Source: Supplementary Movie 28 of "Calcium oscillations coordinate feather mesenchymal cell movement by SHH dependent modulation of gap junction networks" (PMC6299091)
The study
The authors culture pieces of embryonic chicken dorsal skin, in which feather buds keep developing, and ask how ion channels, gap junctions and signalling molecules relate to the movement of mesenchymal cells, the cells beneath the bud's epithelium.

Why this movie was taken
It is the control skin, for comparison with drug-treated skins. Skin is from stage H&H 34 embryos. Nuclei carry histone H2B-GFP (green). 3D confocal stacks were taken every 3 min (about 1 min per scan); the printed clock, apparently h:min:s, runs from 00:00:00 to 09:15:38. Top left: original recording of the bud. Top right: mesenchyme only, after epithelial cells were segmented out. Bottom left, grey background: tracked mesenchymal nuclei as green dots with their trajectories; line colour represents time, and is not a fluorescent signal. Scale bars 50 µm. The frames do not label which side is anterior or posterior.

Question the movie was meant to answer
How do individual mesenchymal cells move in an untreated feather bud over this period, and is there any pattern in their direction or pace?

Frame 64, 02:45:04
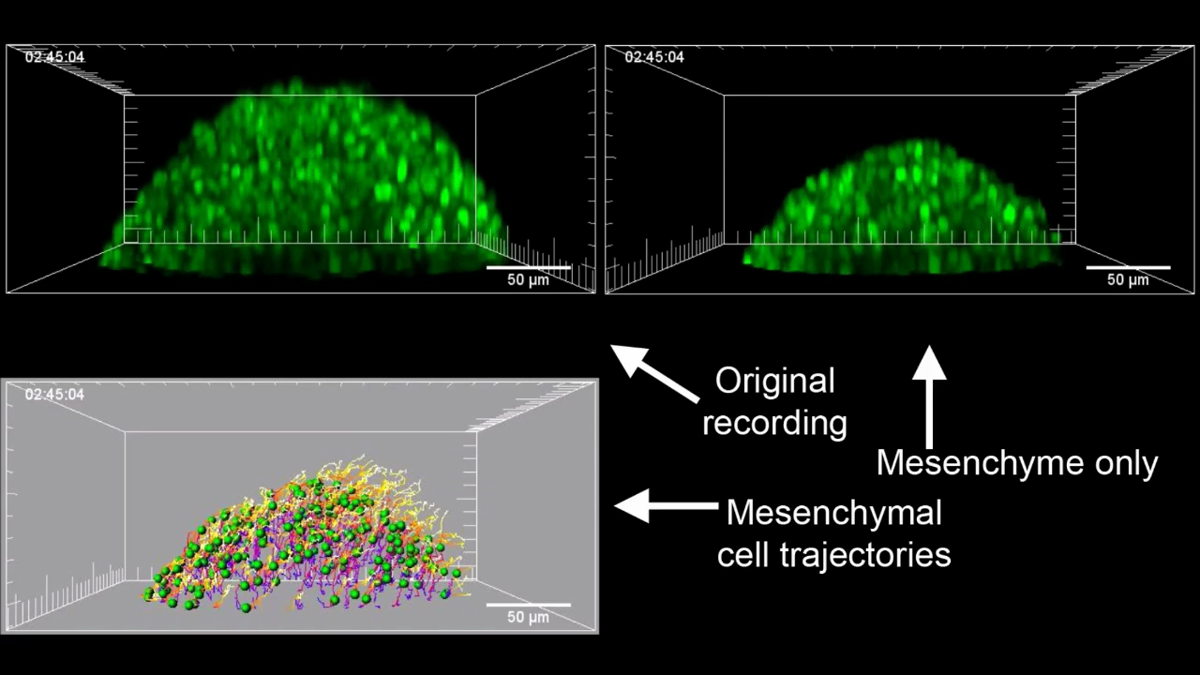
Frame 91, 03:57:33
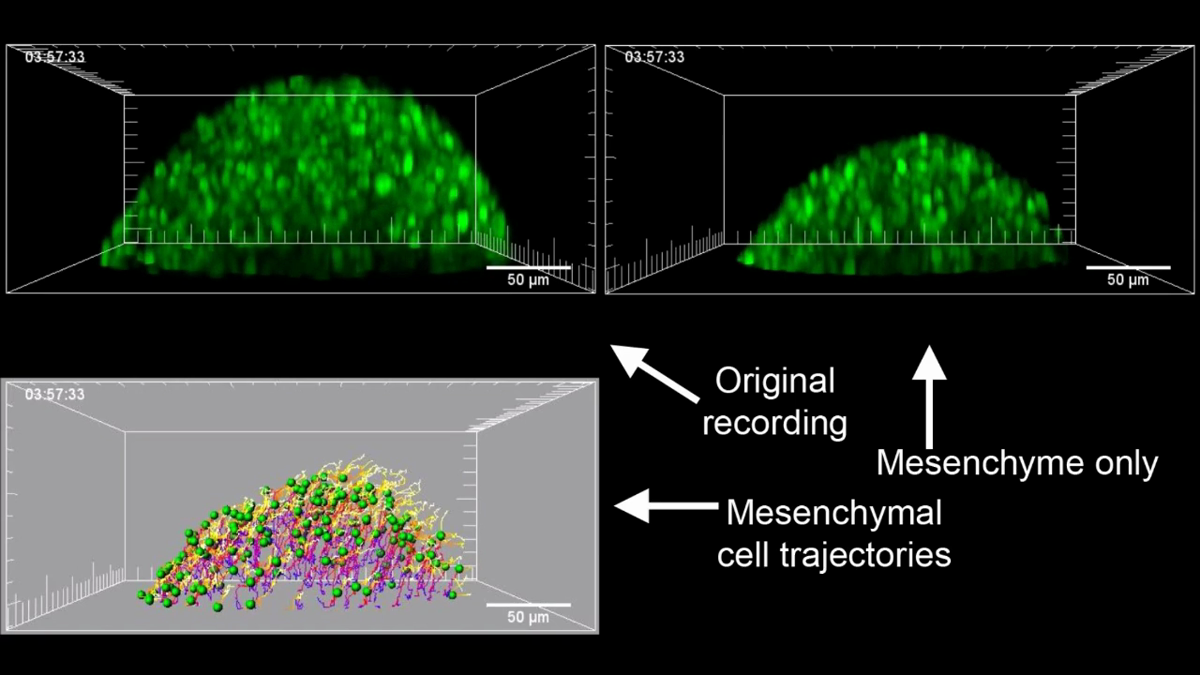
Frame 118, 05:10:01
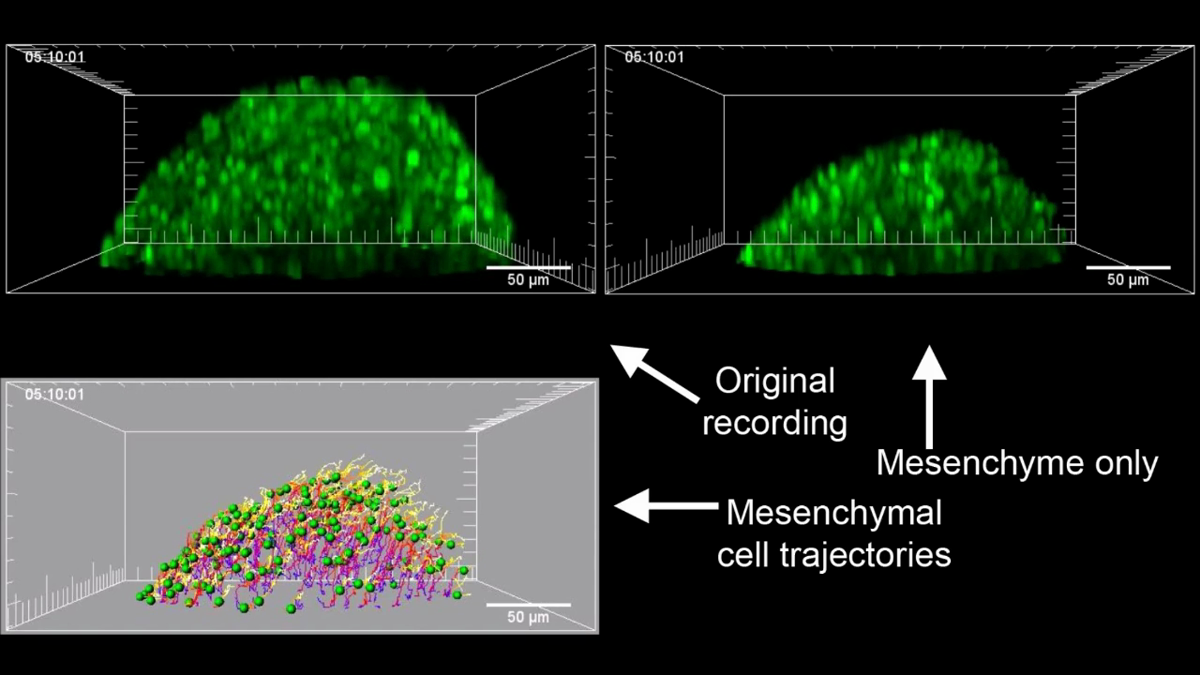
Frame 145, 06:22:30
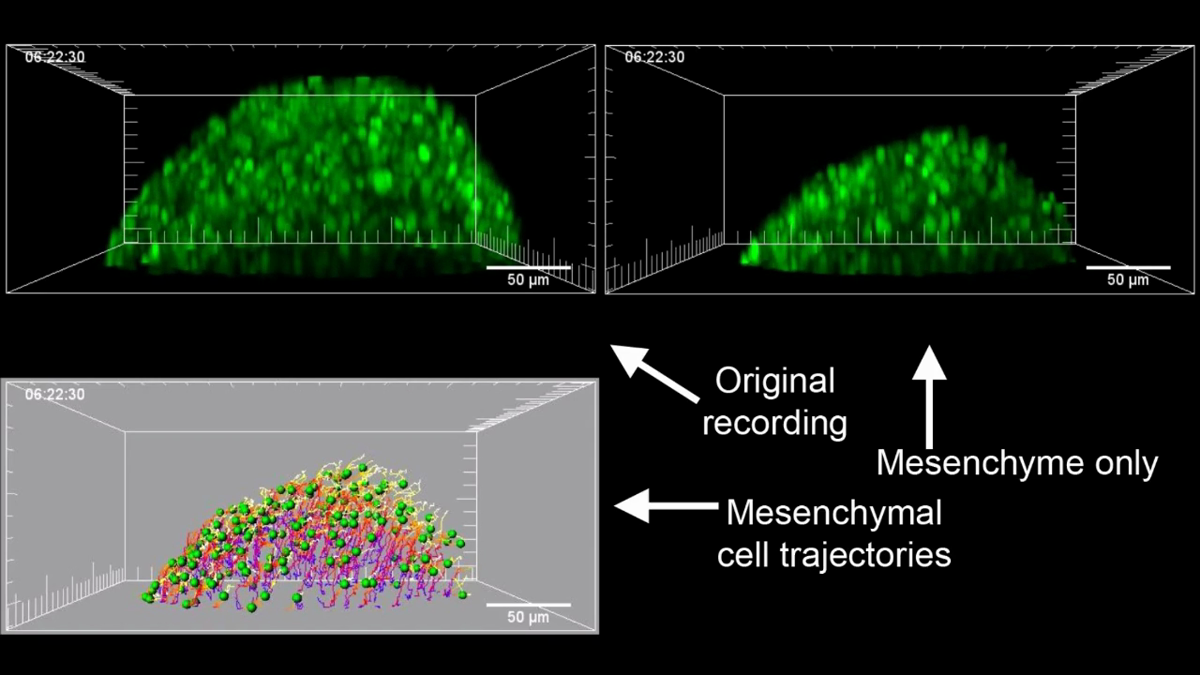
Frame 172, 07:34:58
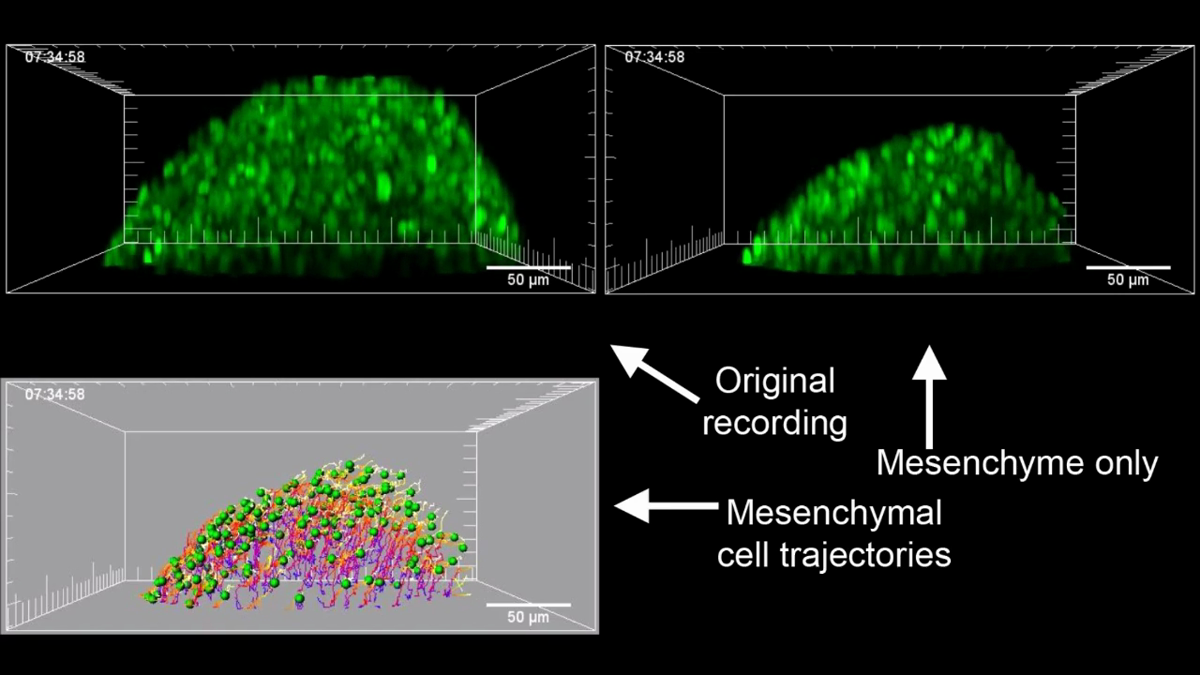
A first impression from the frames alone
A dark, nucleus-poor zone opens at the leaning base while nearby nuclei stay bright. Seen: from about 02:15 a dark patch enlarges just above the base on the leaning side in the whole bud, and the mesenchyme-only core darkens in the same region late on. Several nuclei bordering it remain bright, and the opposite foot stays bright. Tracked dots leave this region behind. Inference: uniform bleaching cannot explain such a local patch. Cells may leave faster than they are replaced, producing a looser or matrix-rich zone (a future hollow or pulp-like space) on one side only. Light blocked by the tissue above is a strong rival, since the leaning shoulder thickens over this area.

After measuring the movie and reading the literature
Dark bud base is probably optical, not emptied
In one untreated feather bud the lower core under the leaning shoulder grows dim as it becomes more deeply buried; this looks mainly like light being lost in thicker tissue, and there is no sign of a real hollow, but a modest loss of cells there could not be tested.

First, what is missing. Nuclei per volume, imaging from below and depth-corrected raw stacks are needed to settle cause, and none is available in these files. The section images in Supplementary Fig. 9 were not opened. The pattern comes from one untreated bud in one nuclear movie.

As this bud rises and leans, its mesenchymal cells travel up and posteriorly. The first reader saw a dark patch open at the base under the leaning shoulder and wondered whether cells had emptied out.

The darkening is real: 151 to 60 in the patch, 129 to 80 in the mirrored region, with the outermost anterior foot steady near 100. Uniform bleaching alone cannot do that. But it starts in the first frames, and the centre of the base darkens about as much, 116 to 61. It is a dark core between two brighter feet.

Loss of light with depth fits best. Tissue above the patch thickens from 78 to 144 pixels, and above the mirrored region hardly at all. The brightness-versus-depth curve of the rest of the bud, taken from the same frames, predicts the patch within about 9% from frame 91 on. Four of five other movies also dim preferentially at the base, including one control bud with a cytoplasmic label; PMA is equivocal.

Several measurements go against a purely optical account. At a fixed depth of 120-140 pixels, the whole bud falls from 104 to 67, so depth alone, by the first frames' curve, explains about a third of the loss. At that depth the leaning half is 14-22% darker late on. The mesenchyme-only panel fits less well. Tracked dots leave the central and leaning base (24 to 1) more than the anterior base (8 to 5), although the tracks seem to follow one starting set and need not show arrivals.

Near-complete emptying is excluded. Dim nuclei are visible in the patch, and nuclear peaks fall only to about 2.2 per 1000 pixels, against 0.5 when nuclei are erased and 2.3 when early frames are merely dimmed. Dimming plus half thinning gives 2.0, so a moderate loss of cells cannot be ruled out. The cultured control section shows no obvious cavity, at low resolution and a later time.

The passages read in the source paper do not mention the dark base. The nearest work opened, PMC13226717, describes upward flow and basal posterior proliferation. I put optical loss as the main cause at about 75%, and a true hollow at about 3%.

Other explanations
1. Moderate thinning of the deep core as cells move up and posteriorly, added to optical loss: about 20-25% as a real contributor. For: low tracked dots go 24 to 1 outside the anterior bin but 8 to 5 inside it; items (i)-(iv) above. Against: tracks appear to follow one starting set (inference), so arrivals need not appear; carbenoxolone low dots also go 23 to 2 without a posterior lean. My count cannot detect 50% thinning.
2. A true one-sided hollow: about 3%. Against: dim nuclei inside the patch; count at least four times the emptied control; the centre dims as well; the cultured control H&E section shows no obvious cavity, at low resolution and a later time. For: darkness only.
3. Uniform bleaching alone: excluded, as the outer anterior foot holds at 99-100; it contributes (whole-bud mean 117 to 89).
4. Light path blocked by the steepening flank: a form of the leading explanation that could produce (ii); not separable.
5. Weaker or diluted viral label in basal cells: untested.

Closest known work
Nearest: PMC13226717 (passages opened): dermal cells migrate upward in protruding buds, proliferation lies mostly at the basal posterior end, and relative cell density was measured at proximal and distal regions at E9-E11. Same tissue and upward flow; I found no one-sided basal void in the passages read. A proliferative posterior base argues mildly against one. Left as new: nothing demonstrated, only an untested possibility of modest thinning.
PMC6299091 (source; opened): same movie, upward-posterior movement; dark base not reported in passages read.
PMC11099144 (passages opened): matrix reorganisation and peripheral pulp in juvenile follicles; later stage, different structure.
PMC7229186 (title and opening only): scattering and absorption limit imaging depth.

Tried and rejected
Comparing the two fluorescence panels as maximum projections (mesenchyme brighter at 44-62% of pixels): display scaling or render mode evidently differs. Peak counts as a test of moderate thinning: the 50%-thinning control failed. Dot counts as density: dots merge and appear to be one starting cohort. The automatic scale-bar measurement failed; about 85 px per 50 um was read by eye and is approximate. Depth profiles of treated whole-bud panels are affected by patchy epithelial label, so base fifths were used. My earlier statement that all five other movies repeat the dimming was narrowed to four after rechecking PMA.

